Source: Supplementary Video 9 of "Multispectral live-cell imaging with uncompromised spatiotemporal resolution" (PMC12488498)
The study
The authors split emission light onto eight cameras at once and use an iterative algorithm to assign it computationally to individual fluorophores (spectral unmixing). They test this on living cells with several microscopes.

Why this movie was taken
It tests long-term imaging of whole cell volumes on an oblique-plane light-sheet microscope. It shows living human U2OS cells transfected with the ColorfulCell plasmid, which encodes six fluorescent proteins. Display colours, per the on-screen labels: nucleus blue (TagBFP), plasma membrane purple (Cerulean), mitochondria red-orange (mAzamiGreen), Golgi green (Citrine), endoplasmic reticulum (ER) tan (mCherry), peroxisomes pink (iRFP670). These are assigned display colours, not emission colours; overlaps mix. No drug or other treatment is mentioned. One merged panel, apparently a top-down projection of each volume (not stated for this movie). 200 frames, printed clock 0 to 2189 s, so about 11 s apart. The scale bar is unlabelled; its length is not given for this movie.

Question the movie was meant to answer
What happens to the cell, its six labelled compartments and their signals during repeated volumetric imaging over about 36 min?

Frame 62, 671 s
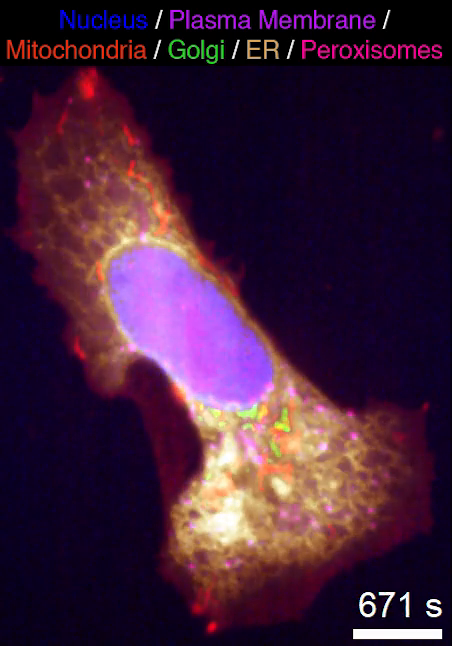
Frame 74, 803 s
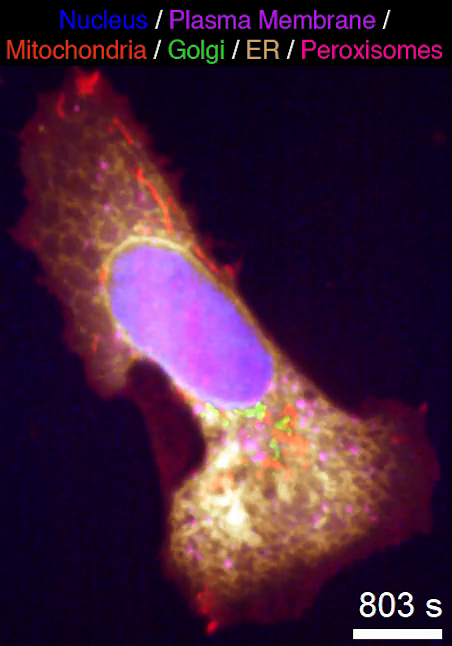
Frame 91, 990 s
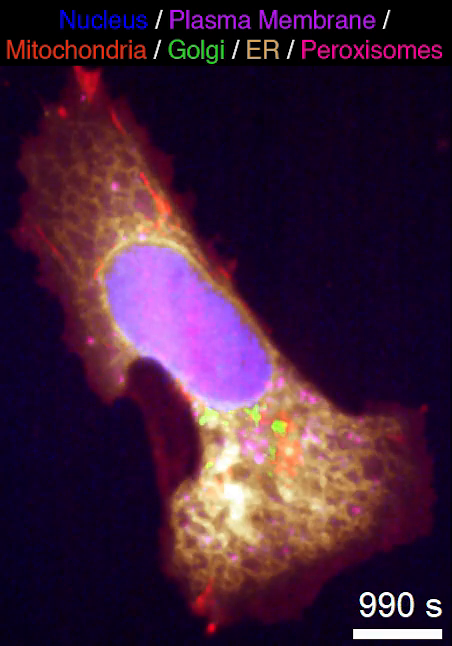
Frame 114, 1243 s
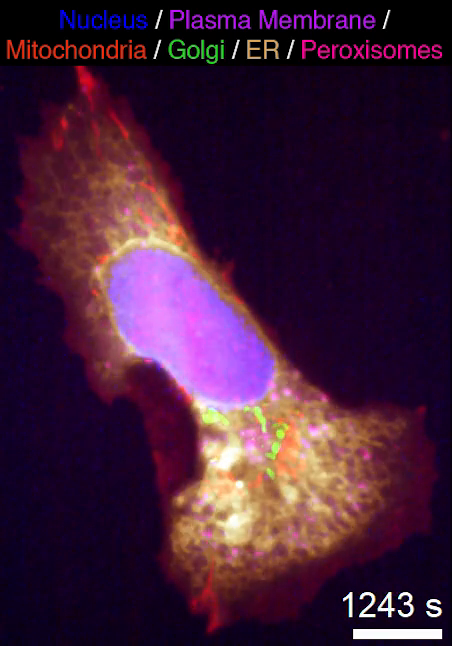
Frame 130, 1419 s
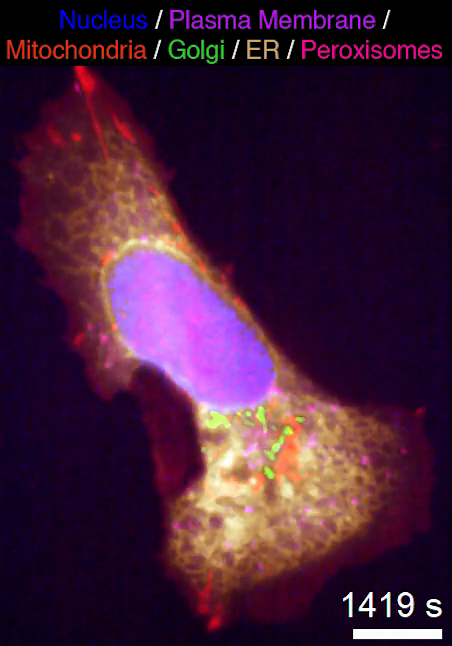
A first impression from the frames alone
Citrine-marked Golgi grows severalfold in projected area while the cell outline stays fixed. Seen: up to about 671 s the Golgi is a few thin elements; by 1243-1419 s it includes a broad element at the concave edge and a bead chain, and it remains larger to the end. The notes estimate a three- to fivefold increase. Established knowledge: interphase Golgi mass does not normally change this much in ten minutes, although Golgi elements readily link, separate and turn. Inference: marker could still be arriving from the ER (transient expression, fluorophore maturation), buried cisternae could be turning flat, or fading mCherry at the same site could be unmasking Citrine or shifting photons to it during unmixing. The growth coincides with loss of the intense ER patch, which makes both cargo transfer and an unmixing artefact worth testing.

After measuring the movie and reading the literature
Golgi "growth" is about half fading overlap
In this one cell the green Golgi patches cover about three times more of the merged picture by the end, but roughly half of that rise comes from bright overlapping signals fading away, and the merged movie cannot show whether the Golgi itself grew.

The test that would settle this, Citrine volume and summed intensity in unmixed 3D stacks of this cell, cannot be run on a merged movie. What follows concerns one cell.

Its Golgi does look larger with time. Green-dominant area rises from about 190 to 640 px over 36 min, gradually. In the first reader's interval the rise is about 1.75-fold, not three- to fivefold, and growth began earlier, when a chain of beads appeared at frames 24-45.

Part of this is visibility. The merge adds ER and other colours to the Golgi and clips; red-clipped pixels there fall by two thirds and white ones nearly vanish. At the later site of the concave-edge element, green was already near ceiling in the first frames, under almost equal red and blue. To size the effect I pasted the late Golgi's colour onto earlier frames cleared of their own Golgi, with a self-control that recovers all of it. On frame 3 only 330-457 of 560-645 px would have been recognised, so fading overlap accounts for 41-61% of the overall rise. From frame 74 its share is 34-92%, depending on the late frame used.

Video 6 shows the same trap with an on-screen reference: the measure rises 2.6-fold, in 2 of 2 cells, while the authors' Golgi curve falls about 4%. In 3 of 3 movies with a separate Golgi panel, area fluctuates or falls, though all are shorter than this one. In Video 8, the other light-sheet volume series, the merge itself shows no clear rise at the usual threshold, which does not repeat the effect.

Measurements against a pure display account are clear. After masking, a 1.8- to 2.5-fold excess remains over frame 3 and 1.04- to 1.5-fold over frame 74. At the bead chain, 261-314 px would have shown on frame 3 and 23 did; green there rose and later reverted against a constant background. An earlier green-only overlay exaggerated masking and is withdrawn.

What causes the remainder is untested. Movement, linking and turning of Golgi elements is the simplest reading: elements visibly move and change shape, the paper shows Golgi fission and fusion in another cell, and a review describes the ribbon as a dynamic equilibrium. Unmixing reassignment, frame-to-frame rescaling and continued arrival of GOLPH2-signal Citrine stay open. Transfer from the fading ER patch rests on timing alone. "Severalfold Golgi growth" should therefore not be taken from this merge; about half is display, the rest undetermined and most likely ordinary.

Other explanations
(a) Photon reassignment from ER or mitochondrial label to Citrine during unmixing, about 10% as main cause. For: red falls where green rises in the beads; planes are unmixed independently. Against: beads are compact, mobile and reversible; in Video 8 the separate Golgi panel shrinks as ER fades. Needs residuals; not testable from RGB.
(b) New or maturing marker, about 10%. For: transient CMV expression imaged after one day; a residual rise survives the masking test. Against: no rise in the Golgi panels of Videos 2, 8, 10 or the plotted intensity of Video 6, but these are other cells and shorter. Untested here.
(c) Rescaling of the Golgi channel between frames, about 8%. For: nuclear blue stays constant for 200 frames while speckle at the left rises 48 -> 69, whereas Video 8 nuclei fade 38%. Against: speckle at the right barely rises (48 -> 52); left, middle and right Golgi regions change at different times. Display settings are not given.
(d) Golgi swelling from photodamage, about 5%. No stress control.
(e) Cargo moving from the fading ER patch to the Golgi, about 2%. Only timing supports it; the ER label is a separate KDEL-tagged mCherry and cannot become GTS-Citrine.

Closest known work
Nearest: PMC12488498 (source, opened): flat Golgi intensity while other labels bleach (Video 6), and Golgi fission/fusion in another cell; no Golgi area for this cell. PMC9263219 (passages opened): Golgi ribbon as a dynamic equilibrium of linking and unlinking, seen live; same kind of rearrangement, no area gain in the passages read. PMC7290758 (passages opened): 3D live imaging of Golgi spread through the cell cycle in RPE1; different cells and slower scale. PMC4409215 (passages opened): ColorfulCell plasmid, Golgi marker is Citrine on a 25-residue GOLPH2 signal. PMC7871415 (abstract only): bleaching distorts segmentation. Left as new: only the unexplained residual rise in one cell, of untested cause.

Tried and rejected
Sudden splice: area rises gradually. Masking as sole cause: rejected by the full-colour overlay. Uniform gain as sole cause: regions change at different times. Green-only overlay: replaced, because its self-control failed. Fixed thirds in a check split the moving left element; wider windows used in a check. RGB fit of ER colour left a residual SD of 12-15 levels, too loose to unmix six labels, so no Citrine intensity is claimed. The sharp-green measure also rises in Video 6 (2466 -> 4259 px), so it is not immune to unmasking.

